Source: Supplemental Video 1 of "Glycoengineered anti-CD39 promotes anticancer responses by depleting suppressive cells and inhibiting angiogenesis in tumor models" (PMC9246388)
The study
The authors engineered a mouse antibody against CD39, a cell-surface enzyme that breaks down extracellular ATP. They changed its isotype and removed fucose from its glycans to alter how it engages Fc receptors on immune cells, and tested it in cultured cells and mouse tumor models.

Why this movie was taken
To watch live how two cell types behave together when the antibody is present. CHO cells expressing mouse CD39 fused to EGFP (green) were cultured with the mouse monocyte-macrophage line J774A.1, which carries no fluorescent label and is seen by differential interference contrast (grey); 4 J774A.1 were seeded per CHO cell. Left panel (CTRL): control antibody. Right panel (αCD39): anti-CD39 antibody. Both at 2 µg/mL, with imaging starting 30 min after addition. Confocal microscope, 20× objective; the methods give one image every 2 min for 250 min, but no clock is printed and it is unsure whether the file covers the whole period. Scale bar 20 µm.

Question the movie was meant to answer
Does the anti-CD39 antibody, compared with the control antibody, change how the two cell types interact or where the CD39-EGFP signal is found over time?

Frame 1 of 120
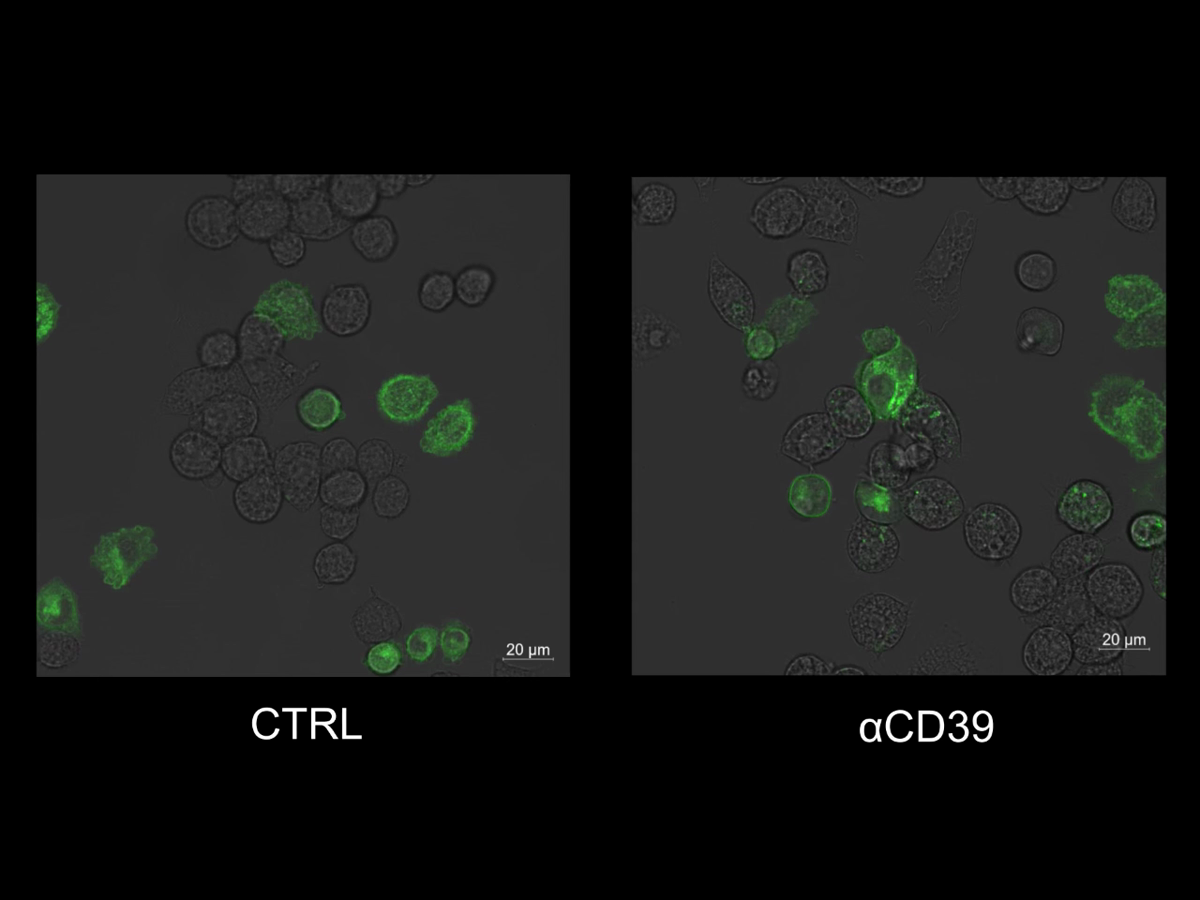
CHO cells display mouse CD39-EGFP, an ectoenzyme anchored in the plasma membrane that breaks down extracellular ATP, while unlabelled J774A.1 macrophages move among them as potential effectors. Antibody bound to CD39 leaves its Fc portion facing outward. Macrophage Fcγ receptors can engage it, and in other systems clustering of these receptors drives either engulfment of whole targets (phagocytosis) or nibbling of membrane pieces (trogocytosis). Because only the CHO cells make the EGFP fusion, signal inside a macrophage would report material taken from a CHO cell.

With control antibody, the two populations remain distinct: CHO cells carry CD39-EGFP along their ruffled edges and in surface speckles, and the macrophages are essentially dark, even one pressed against a CHO cell. With anti-CD39, many macrophages already hold small CD39-EGFP puncta, including some touching the brightly labelled CHO cell at the centre of the cluster and others with no CHO cell beside them. Transfer has therefore probably been under way during the 30 minutes before imaging. Small puncta beside largely intact CHO cells suggest nibbling, although uptake of shed vesicles or debris could look similar, and some punctate cells could be dim CHO cells. Autofluorescence is less likely, since control macrophages lack these spots.

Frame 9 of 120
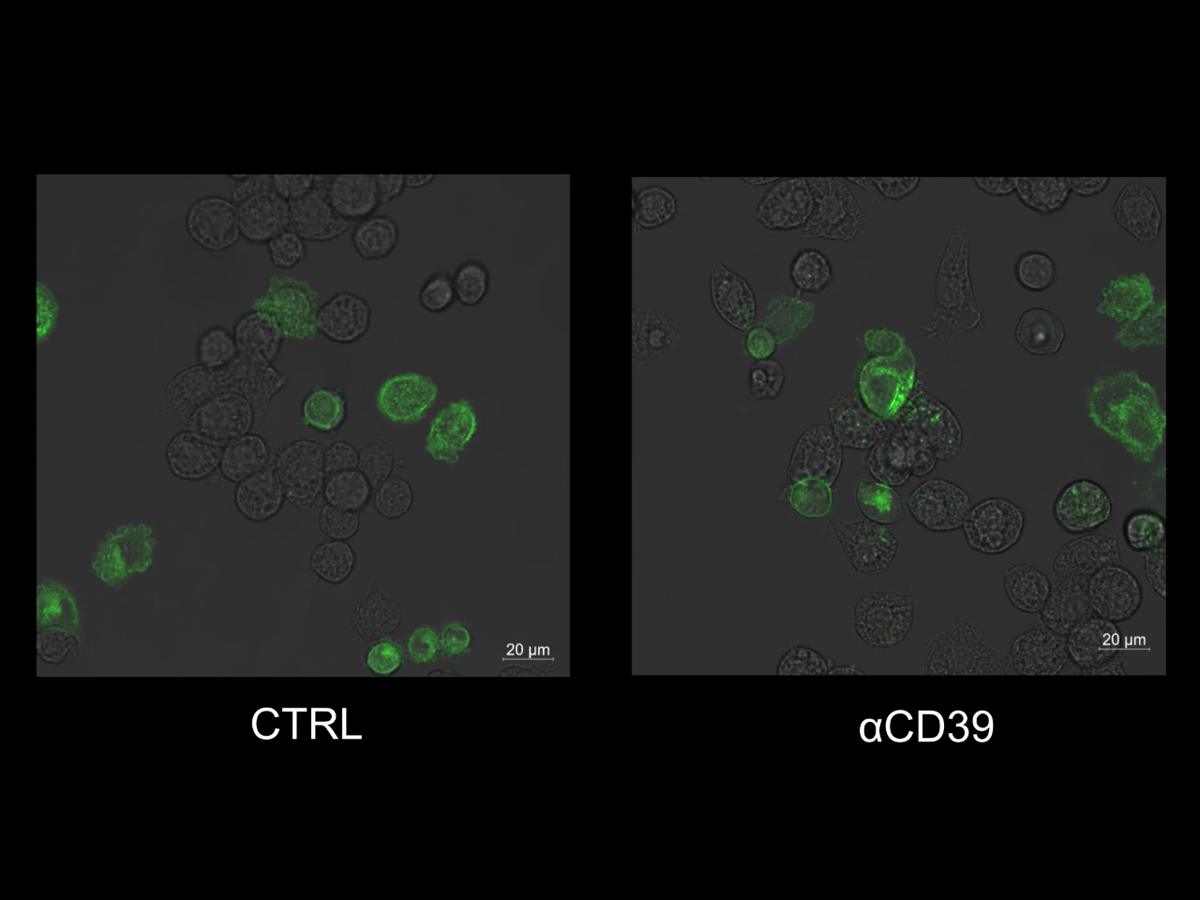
With anti-CD39, macrophages keep engaging CHO cells and appear to take up CD39 in fragments while the target cells stay whole. The macrophage on one flank of the central CHO cell holds a few more CD39-EGFP spots than at first. Its neighbour on the other flank began with short curved strands near the shared contact, and these now sit among a growing number of dots (about 7 at the start, 12 now). Strands like these fit membrane being pulled off and then broken into vesicles, so they favour nibbling over engulfment, though no single piece can be followed across. The central CHO cell is brightest along the side facing this second macrophage, possibly where antibody-bound CD39 is gathered by Fcγ receptors. A further macrophage, which first reached a round CHO cell with only a short process, has stretched and now presses its broad end against it, so a new contact is forming.

With control antibody, a second macrophage closes on the upper CHO cell, yet both neighbours stay dark. Contact alone over this interval is therefore not enough for visible transfer.

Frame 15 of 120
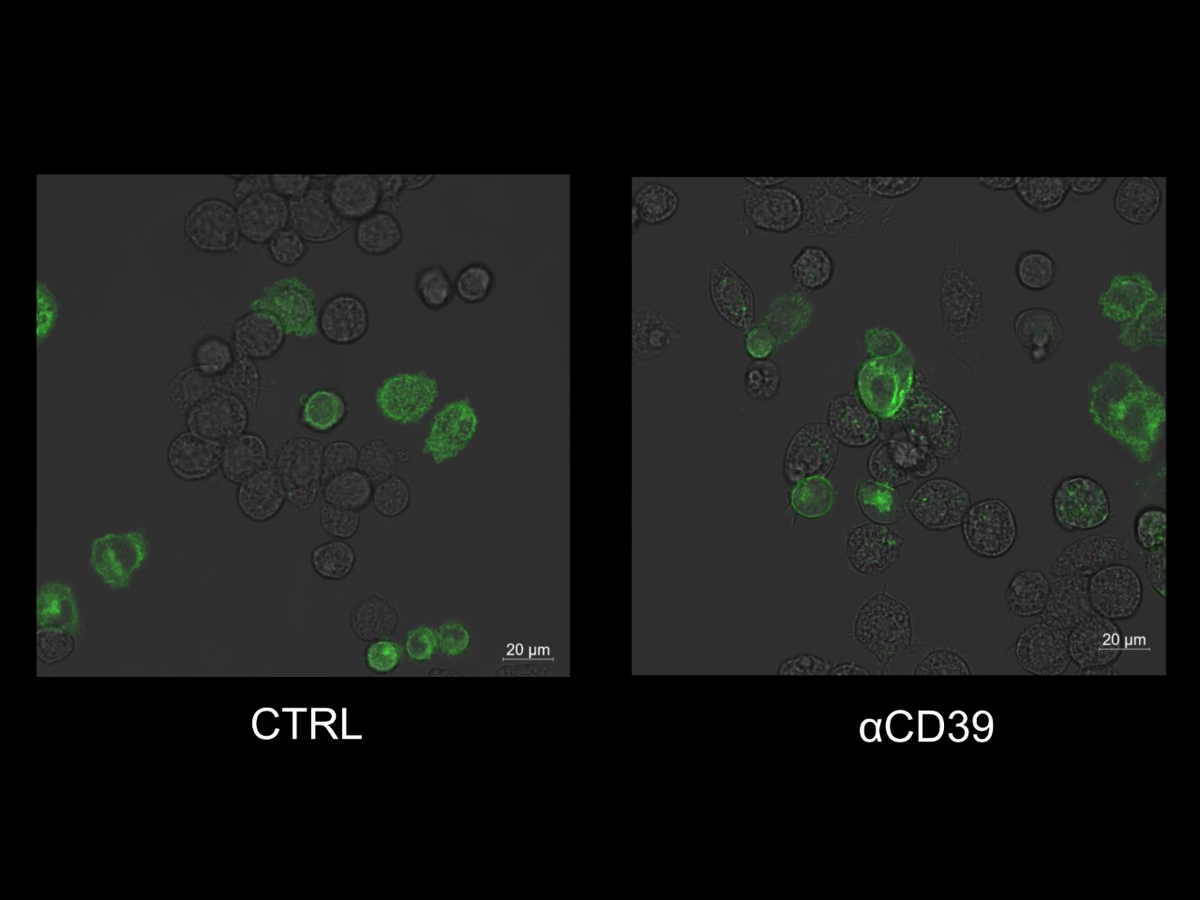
With anti-CD39, a newly made contact begins to polarise its target. The round CHO cell had an even CD39-EGFP rim before the macrophage spread onto it; now the rim under that macrophage is about 1.7 times as bright as the opposite side, and the macrophage itself shows its first clear dots. This is the order expected if Fcγ receptors draw antibody-bound CD39 into the contact and pieces are then taken, although membrane folding at the contact could also brighten it.

In the macrophage flanking the central CHO cell, the curved strands near the contact have given way to smaller, rounder dots spread deeper into the cell. This fits torn membrane being broken up and carried inward on the endocytic route, although individual pieces cannot be traced. The bright band on the CHO cell facing it has become narrower, yet the cell stays whole. EGFP dims in acidic compartments, so visible dots may understate uptake.

With control antibody, a CHO cell reshapes its ruffled edge, showing active membrane, but the macrophages still touching CHO cells remain dark. Prolonged contact still produces no visible transfer.

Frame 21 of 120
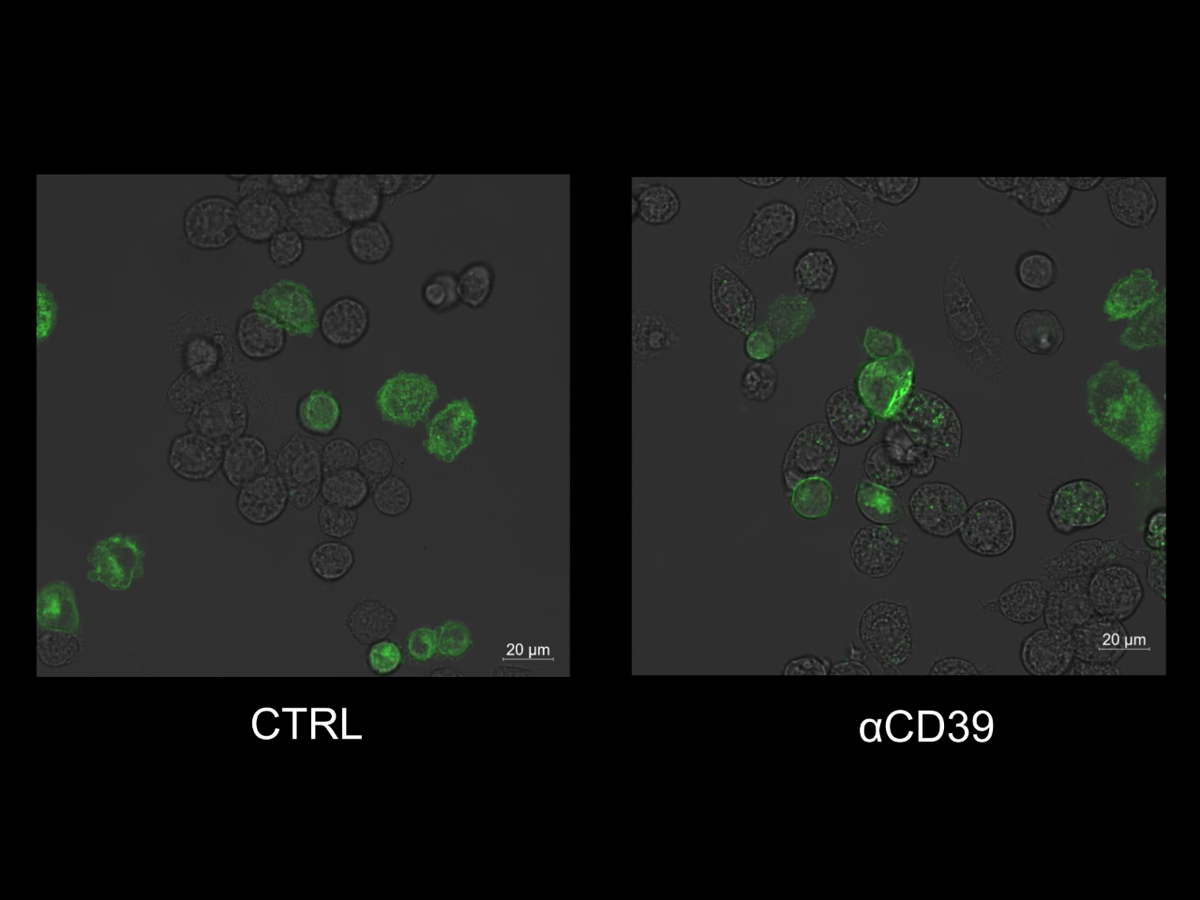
With anti-CD39, CD39 stays enriched on the flank of the central CHO cell that faces its macrophage, and that macrophage keeps accumulating it. The facing side now carries thick, bright CD39-EGFP streaks at its lower end, and the macrophage's interior holds more signal than before. The narrower band in the previous note therefore did not mark lasting depletion. Fcγ receptors may be drawing mobile CD39 toward the contact while pieces are pulled away, but folding of the CHO membrane could also brighten the streaks. The CHO cell remains whole, still favouring nibbling. The round CHO cell likewise keeps its brighter cap under the macrophage pressed on it, and that macrophage keeps its few new dots.

A heavily speckled round cell, apart from any bright CHO cell, keeps its dots while pushing out a small protrusion. If it is a macrophage, it is holding its cargo after contact ends.

With control antibody, macrophages touching the upper CHO cell remain dark.

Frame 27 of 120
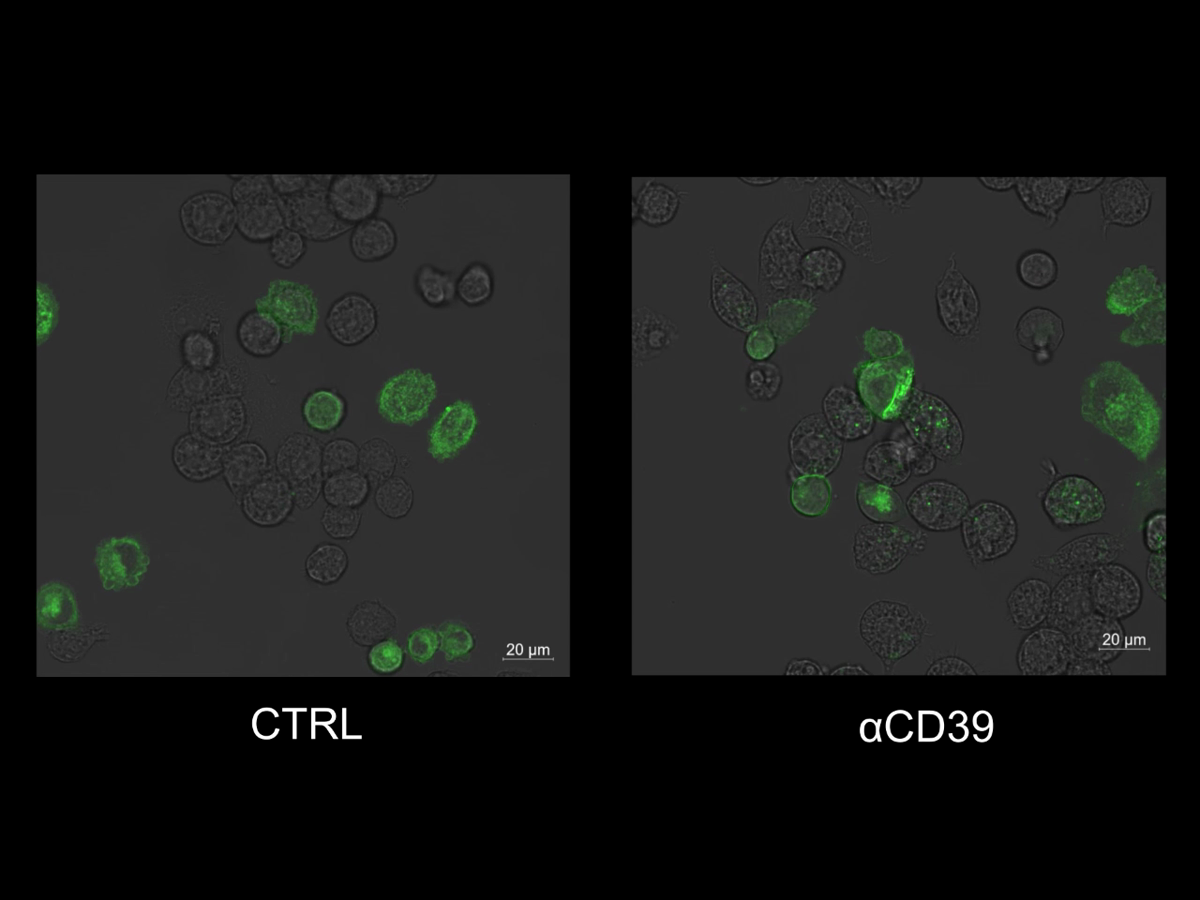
With anti-CD39, a fresh encounter begins beside the small CHO pair away from the central cluster. A macrophage with no CD39-EGFP of its own has crawled in and spread against the dimmer CHO cell, whose edge is now brightest along that contact and whose outline starts to shrink. Because this macrophage starts empty, any signal it gains later can be dated.

The macrophage flanking the central CHO cell seems to be packaging captured CD39 while its contact persists: its short, irregular pieces have largely given way to separate, round dots spread through the cell, consistent with membrane fragments maturing into endosomes. CD39 still lines the facing flank of the CHO cell as a more continuous bright edge with small beads at its upper end, and none is seen detaching. The CHO cell stays whole, so nibbling remains the better reading. Each panel shows a new image only about every sixth frame, so transfer speed cannot be judged.

The isolated speckled cell keeps its dots while extending slender projections, so it is active and probably a cargo-bearing macrophage.

With control antibody, an untouched CHO cell rounds and smooths, showing that shape change alone needs no macrophage attack. Macrophages touching CHO cells stay dark.

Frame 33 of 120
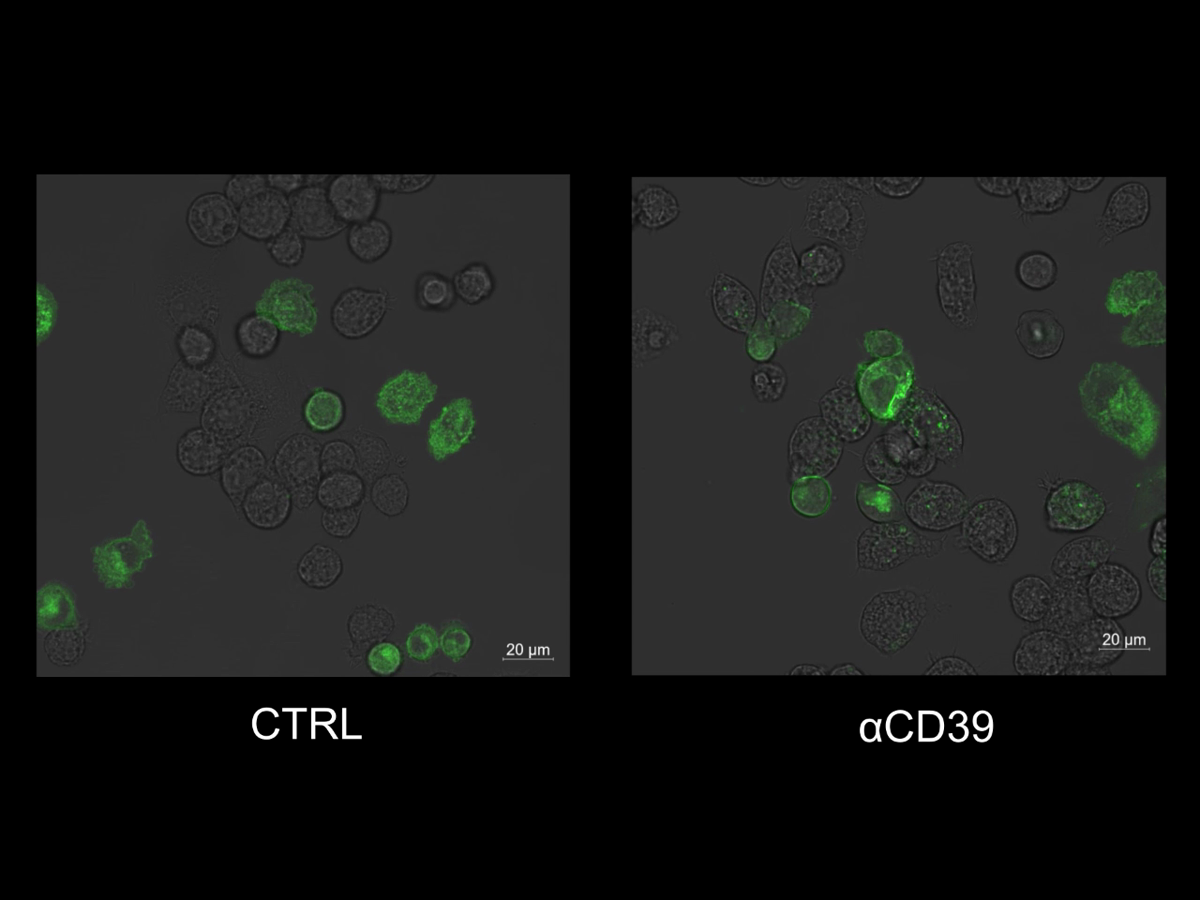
With anti-CD39, the newly arrived macrophage settles onto the dimmer cell of the small CHO pair. It hugs the CHO edge, where CD39-EGFP now forms a bright line with its strongest spot at one corner of the contact, and the CHO cell is narrower. The macrophage itself is still empty, so gathering at the contact comes before any visible transfer here. The round partner, pressed by another macrophage that has carried dots from the start, has become tapered. This may reflect pulling at antibody-bridged contacts, though CHO cells also reshape on their own.

In the macrophage flanking the central CHO cell, many small dots now lie near the contact as well as deeper inside, which fits fresh nibbling added to older endosomes, though no piece is followed. CD39 still lines the facing flank and the CHO cell stays whole.

The isolated speckled cell shortens its projections yet keeps its dots.

With control antibody, a CHO cell extends a broad lobe, while macrophages touching CHO cells remain dark.

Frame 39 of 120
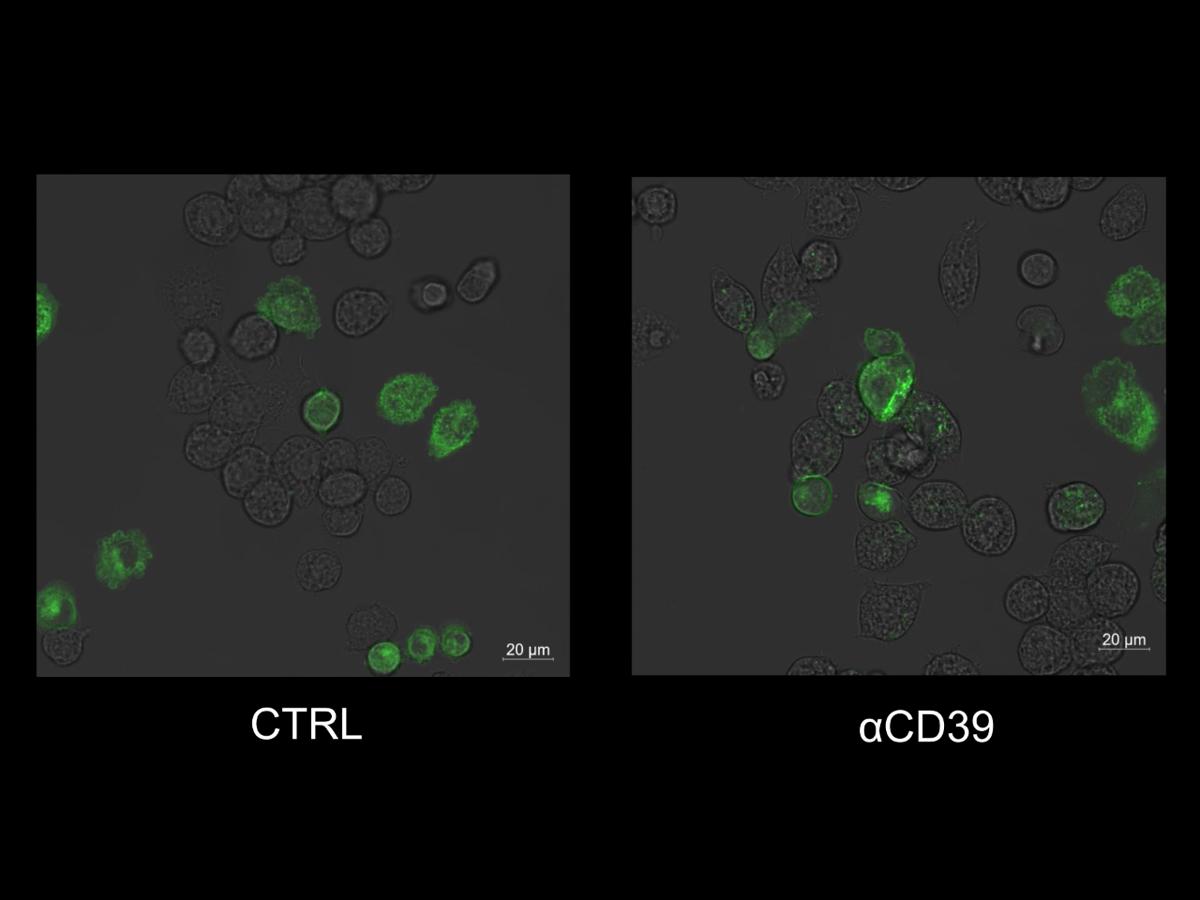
With anti-CD39, macrophages hold their contacts and the dimmer cell of the small CHO pair continues to shrink under its macrophage. CD39-EGFP still outlines that contact and is brightest at its edge, yet the macrophage remains empty, so contact and gathering need not give visible transfer at once.

On the central CHO cell, the flank facing its macrophage keeps a thick streak with bright beads, while the opposite rim is about as bright as before, so its CD39 has not become visibly more one-sided. The flanking macrophage still holds many dots, about as many as in the last image. The CHO cell remains whole.

The isolated speckled cell pulls in most of its projections yet keeps its dots, again suggesting stored cargo. A large CHO cell with no macrophage visibly touching it draws in part of its margin and stays brightly labelled, so antibody alone has not visibly stripped its CD39.

With control antibody, one CHO cell retracts its broad lobe and the round one becomes angular, but neighbouring macrophages remain dark.

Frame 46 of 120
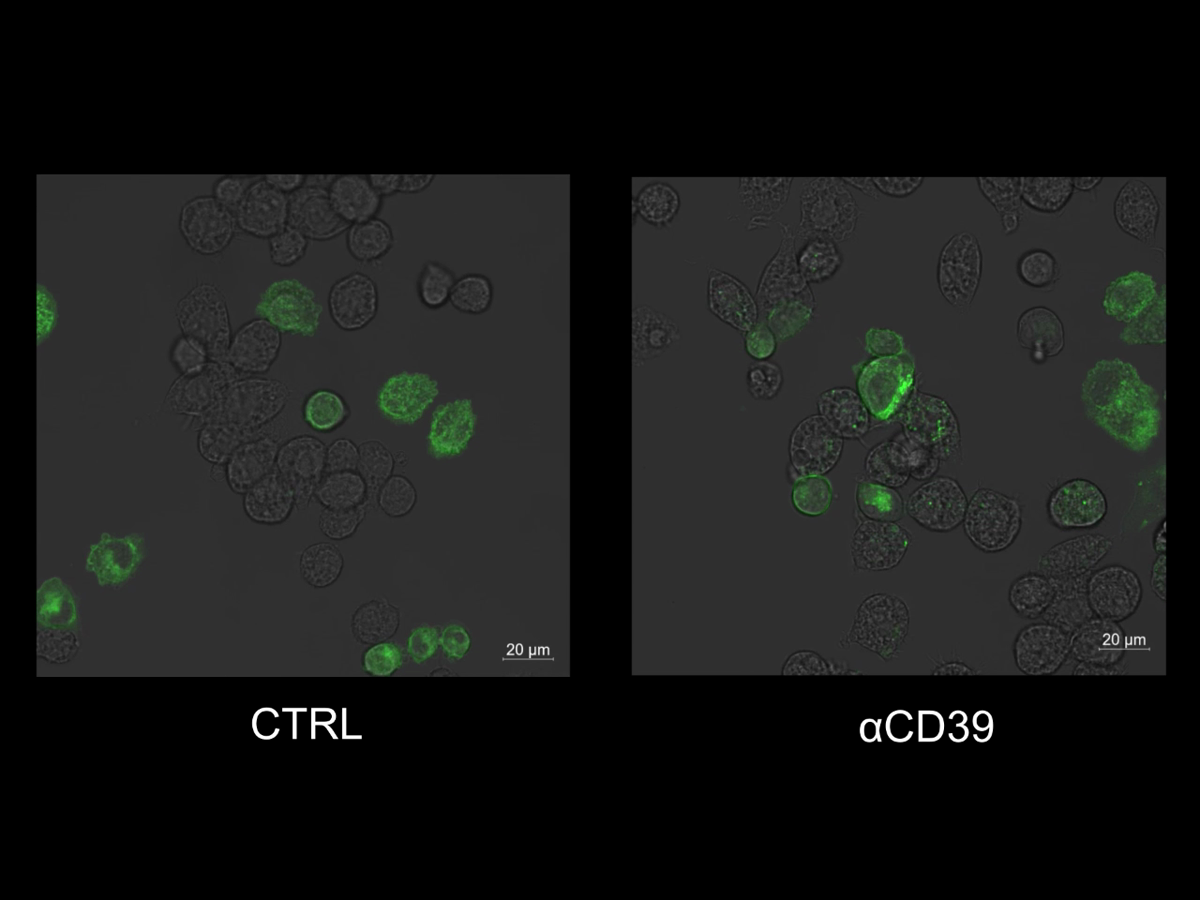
With anti-CD39, the macrophage flanking the central CHO cell goes on loading. Its outline is roughly constant, but it now contains about 17 CD39-EGFP dots, some gathered into larger bright clumps, where it had about 7 at the start. Clumps are expected if endosomes carrying nibbled membrane fuse or cluster. The CHO cell still carries a thick bright band on the facing flank and stays whole. By contrast, the macrophage spread over the dimmer cell of the small CHO pair is still empty despite a bright CD39 line along its contact.

Another macrophage, below the small bright cell, has a distinct CD39-EGFP spot at its margin, possibly a newly captured fragment or one carried outward. The isolated speckled cell has rounded up with its dots retained. The large CHO cell has re-spread its margin and remains bright, so its earlier retraction was reversible.

With control antibody, macrophages beside CHO cells remain essentially dark. One faint speck persists between clustered macrophages, so rare background uptake or trapped debris is possible, far below the anti-CD39 pattern.

